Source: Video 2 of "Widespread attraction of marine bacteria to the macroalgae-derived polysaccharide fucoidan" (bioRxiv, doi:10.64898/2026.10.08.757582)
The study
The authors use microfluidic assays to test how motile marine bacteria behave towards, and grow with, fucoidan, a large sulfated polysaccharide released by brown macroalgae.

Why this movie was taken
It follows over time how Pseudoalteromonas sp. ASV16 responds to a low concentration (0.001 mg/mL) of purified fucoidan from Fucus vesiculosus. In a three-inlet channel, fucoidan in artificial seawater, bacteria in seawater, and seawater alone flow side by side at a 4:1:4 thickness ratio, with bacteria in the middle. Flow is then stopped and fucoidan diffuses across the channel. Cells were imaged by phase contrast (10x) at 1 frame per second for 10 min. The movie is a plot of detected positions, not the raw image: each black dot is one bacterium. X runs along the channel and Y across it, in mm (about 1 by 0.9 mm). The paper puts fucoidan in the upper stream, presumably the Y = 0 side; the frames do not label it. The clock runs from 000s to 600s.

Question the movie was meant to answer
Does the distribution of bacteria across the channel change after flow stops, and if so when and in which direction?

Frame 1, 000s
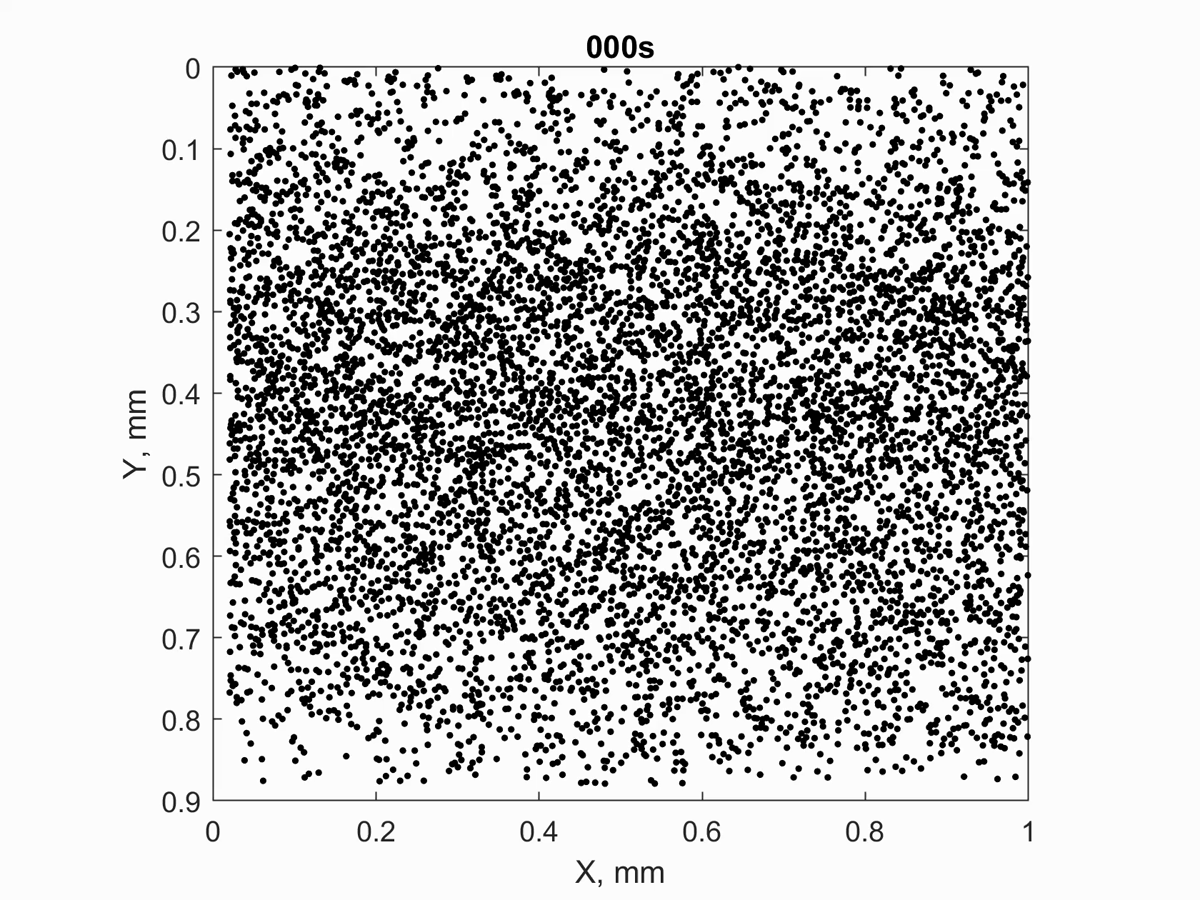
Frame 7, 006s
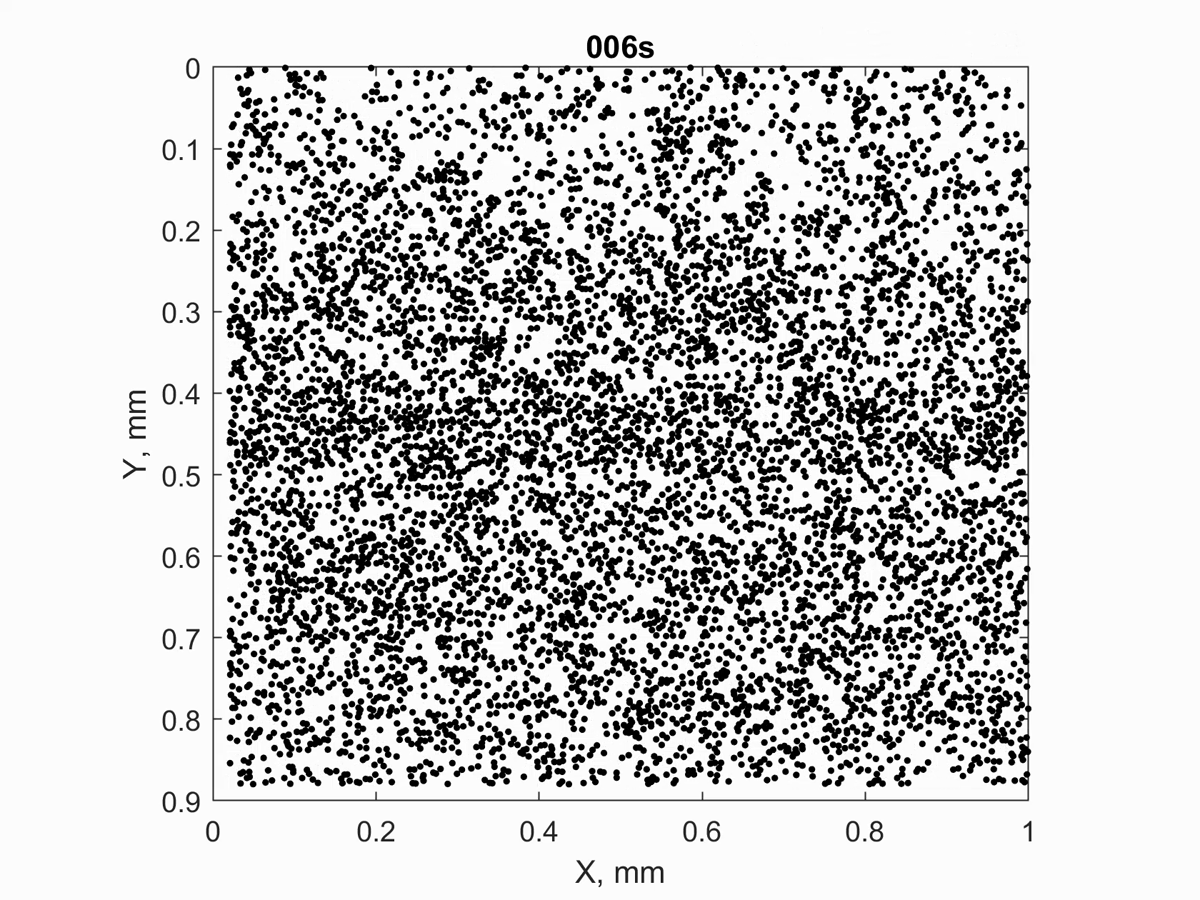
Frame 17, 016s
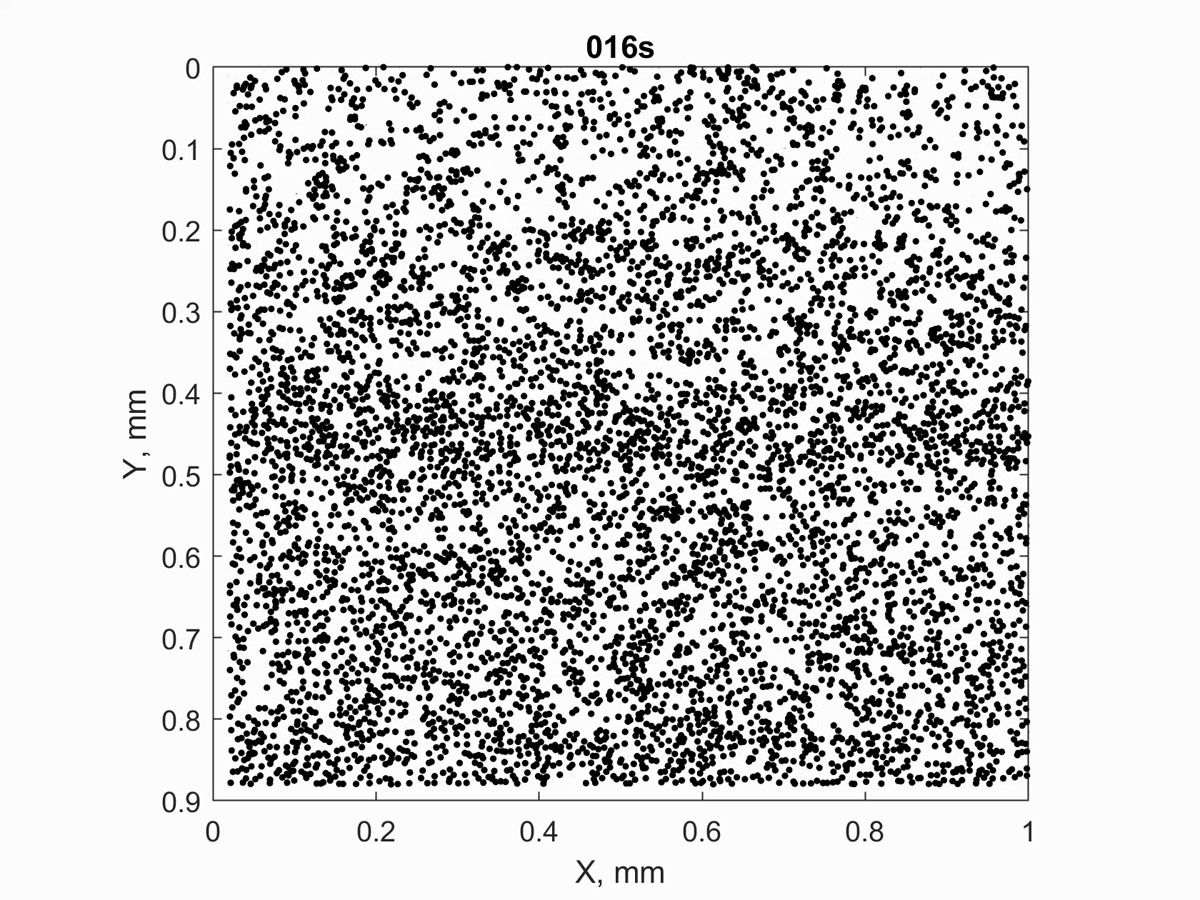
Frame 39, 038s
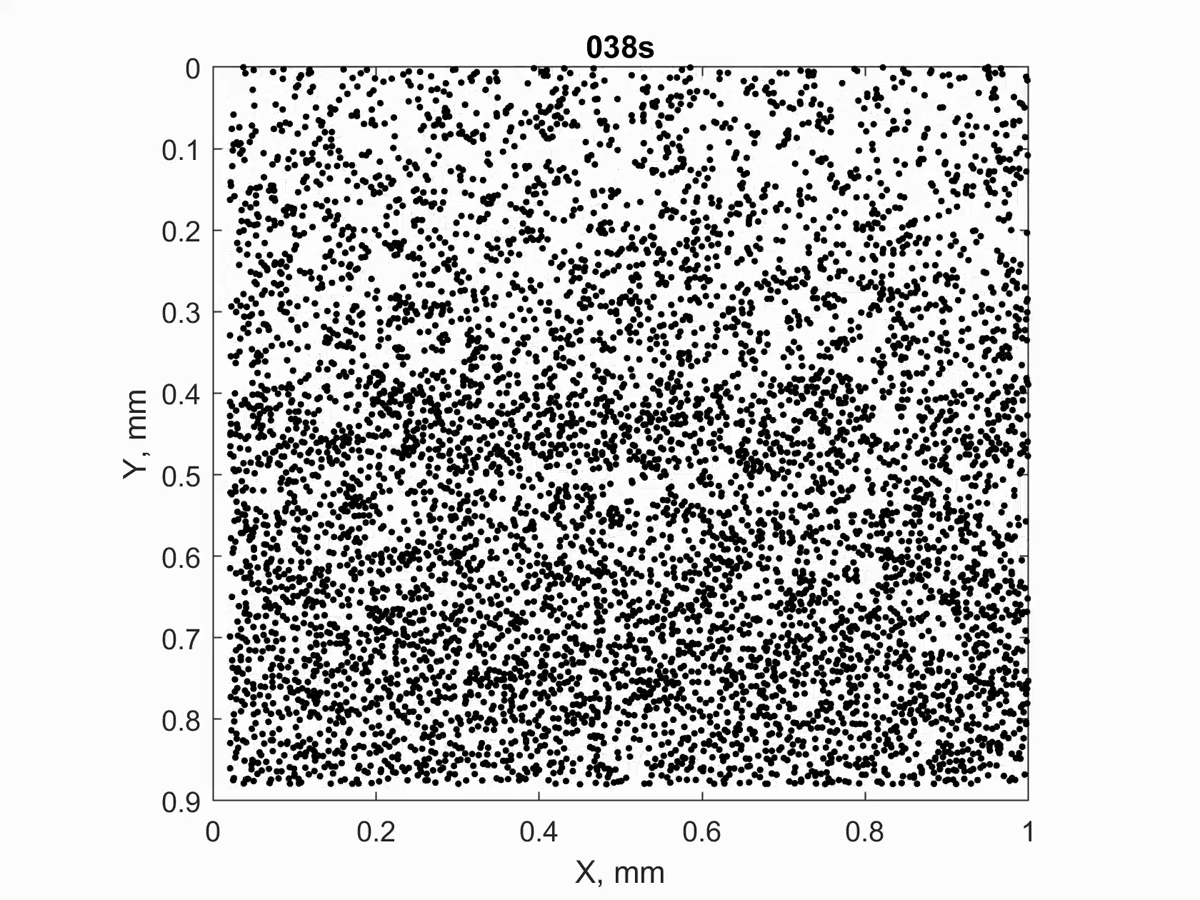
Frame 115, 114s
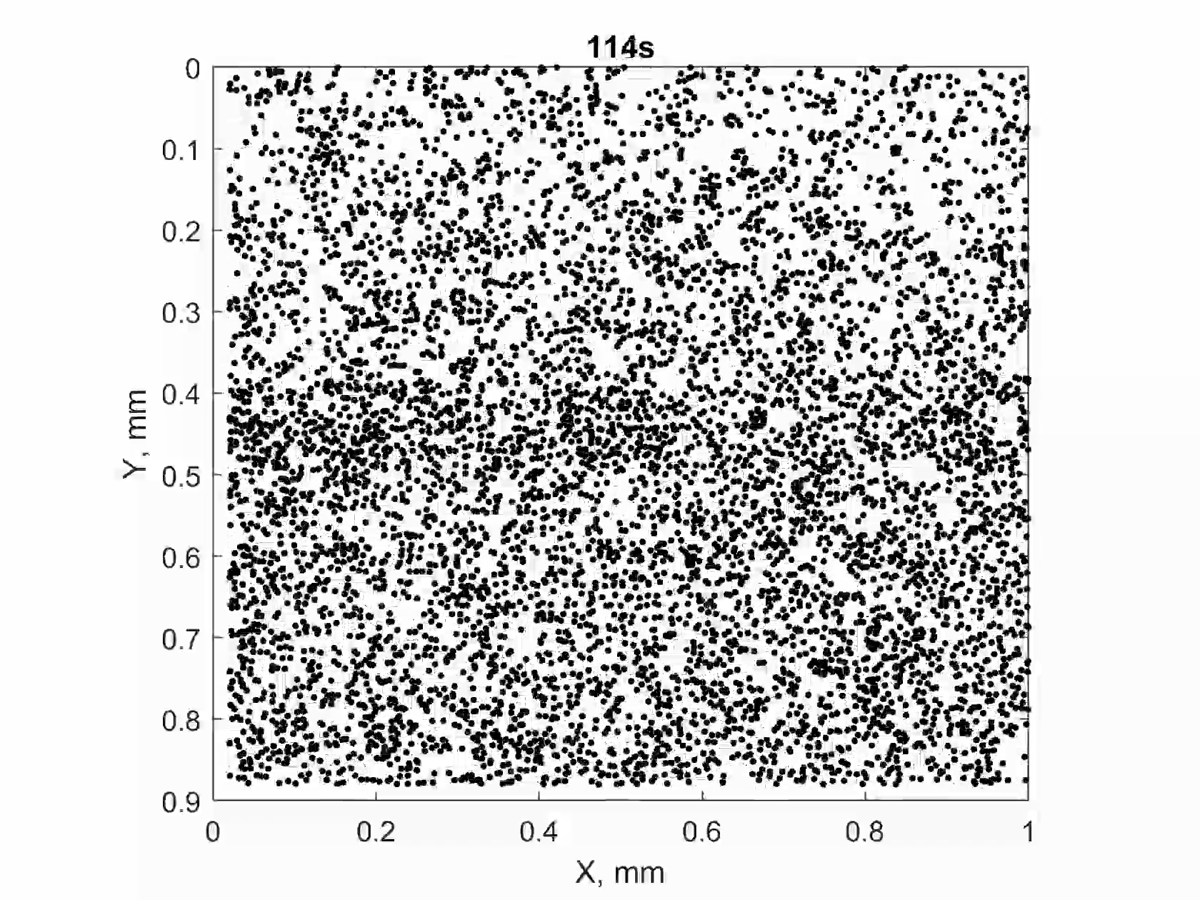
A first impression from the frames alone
The low-dose population makes a transient directed shift that peaks near one minute, too early for a slow polymer gradient. Seen in frames: the population leans slightly toward Y = 0 at 0 s, leans the other way by 6 s, is most lopsided at roughly 34-68 s, is clearly recovering by 102-136 s and is nearly even by about 250 s. Established: random motility can even out a profile but cannot carry it past evenness to the opposite lean. A solute with diffusivity D levels across width L in about L²/(π²D). For L of 0.9 mm this is about 1.5 minutes for a small molecule near 1000 µm²/s, and tens of minutes for a large polymer. Inference: the time course looks more like a response to a short-lived small-solute gradient (oligosaccharide, salt, pH or carry-over in one stream), or to fucoidan followed by adaptation, than to a lasting fucoidan gradient. If the plot is mirrored and fucoidan entered on the larger-Y side, the same shift would be brief attraction at a very low dose. The direction in the plot is clear, but its meaning depends on that unlabelled axis.

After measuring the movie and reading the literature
Low-dose shift is real; its direction is uncertain
In this one movie, swimming bacteria shift to one side of the channel for about a minute and then drift back, as the paper already plots, but the plot looks flipped top to bottom relative to the high-dose movie, so whether they fled or approached the seaweed sugar needs the raw images to settle.

What would decide the cause is missing: no seawater-only run, no swapped inlets, no fractionated fucoidan at this dose. Cause and true direction stay untested.

The shift itself is real in the one movie of this condition. The population centre moves from 0.430 to 0.516 mm in 50 s and is at 0.456 mm by 250 s. An edge-zone index swings from +0.026 to -0.487 at 56 s and is -0.10 at 250 s, against frame noise of 0.015. The central band does not move, so the fluid was not sliding across. The starting lean was slight, and detected density fell about 14% meanwhile.

It is not new. Fig. 3C plots it, Fig. 3B shows this dose at 90 s, and the text gives a peak at 60-90 s and relaxation by 180 s. The paper also notes that the polymer gradient outlasts the response. But only 1 of 3 low-dose replicates looks like this movie; another turns positive and a third stays negative. The low-dose curve in Fig. S10 also stays negative.

The small-solute inference does not follow from timing. A gradient is steepest at flow stop, long before the solute levels out. Labelled fucoidan loses over half its peak slope by 60-90 s, and cells at 35-50 µm/s can cross half the channel in that time. Video 1, at 1000 times the dose, has a similar time course; Videos 4 and 5 last longer, so the timing is not general. Fractionation and ion-free tests argue against small solutes, but only for attraction at 1 mg/mL. Low-dose repulsion lost significance after purification, so a small solute is not excluded.

What remains is the unlabelled axis. In 4 of 4 other position movies, a blank detection margin lies at Y = 0. Video 2 has none there and stops at 0.88 mm. Video 6's uncropped last frame spans 0.02-0.94, so plotting 0.9 minus Y would give exactly this. I put a mirrored display at 80%; a shorter field with an offset would also fit. Turned over, the profile resembles Video 1's, though less lopsided, and the two are separate recordings.

This does not overturn the reported repulsion. The plot may correct a camera or inlet reversal, although Methods mention only a top fucoidan inlet. Fig. S7E supports repulsion and does not look mirrored. I put low-dose attraction at 17%. Raw frames with inlet records would settle it.

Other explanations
1. Short-lived small-solute gradient (first reader's reading), about 10%. For: it would give an early, brief response; low-dose repulsion of ASV16 lost significance after purification, which fits a contaminant. Against: early timing is equally expected from the polymer; activity at 1 mg/mL sat in the >5 kDa fraction and persisted without counter-ions. Those tests were for attraction at 1 mg/mL and do not cover this dose.
2. Adaptation as the main cause of the return, about 20% within the best explanation; untested.
3. Device, inlet or medium mismatch, about 20%. For: no seawater-only three-inlet run seen in the movies or figures opened; the three low-dose replicates disagree in sign over time. Against: fixed band; all four other movies respond in the direction expected for attraction.
4. Attraction at low dose shown mirrored, about 15-20%. For: edge margins; Methods load fucoidan in the top inlet with no swap mentioned in the passage read; 4 of 4 other movies go to Y=0. Against: Fig. S7E (L. hyperborea 0.001 mg/mL) goes to the far side and does not look mirrored (few cells at its upper edge, so weak); ISCA IC 0.58 leans to repulsion, not significant; the authors may have corrected a camera or inlet reversal.
5. Crop and offset instead of mirror, about 20% for orientation; not excluded.

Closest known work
Nearest: source preprint 10.64898/2026.10.08.757582, opened: same movie, curve, timing and the same point about slow polymer levelling. Left as new: only the edge-margin evidence that Video 2 is displayed mirrored, a display question and not a biological finding.
PMC10700628, opened by keyword passages: marine bacteria attracted to laminarin in end-point wells; no minute-scale shift and no low-dose repulsion in passages read.
PMC11149930, opened by keyword passages: E. coli accumulates at millimolar potassium, fast adaptation, Tar-only cells show repellent-like then attractant-like signalling; precedent for ion-driven two-signed responses, not polysaccharide.
PMC7960630 and PMC10365836: search abstracts only, not opened.

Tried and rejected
Bulk flow or drift: band fixed. Noise: shift is about 30 frame-noise SDs. Video 2 as Video 1 turned over: long-lived dots do not match mirrored, unmirrored or rotated (maximum correlation 0.03; positive control between halves of Video 2 gives 0.52). Video 6 as the low-dose S7E recording: opposite side, more dots, +0.54 still at 180 s, so its condition is left unassigned; the sign flip to -0.45 at its end is an axis change in the display. My first statement that a crop offset could not end detections at 0.88 was too strong and is withdrawn.

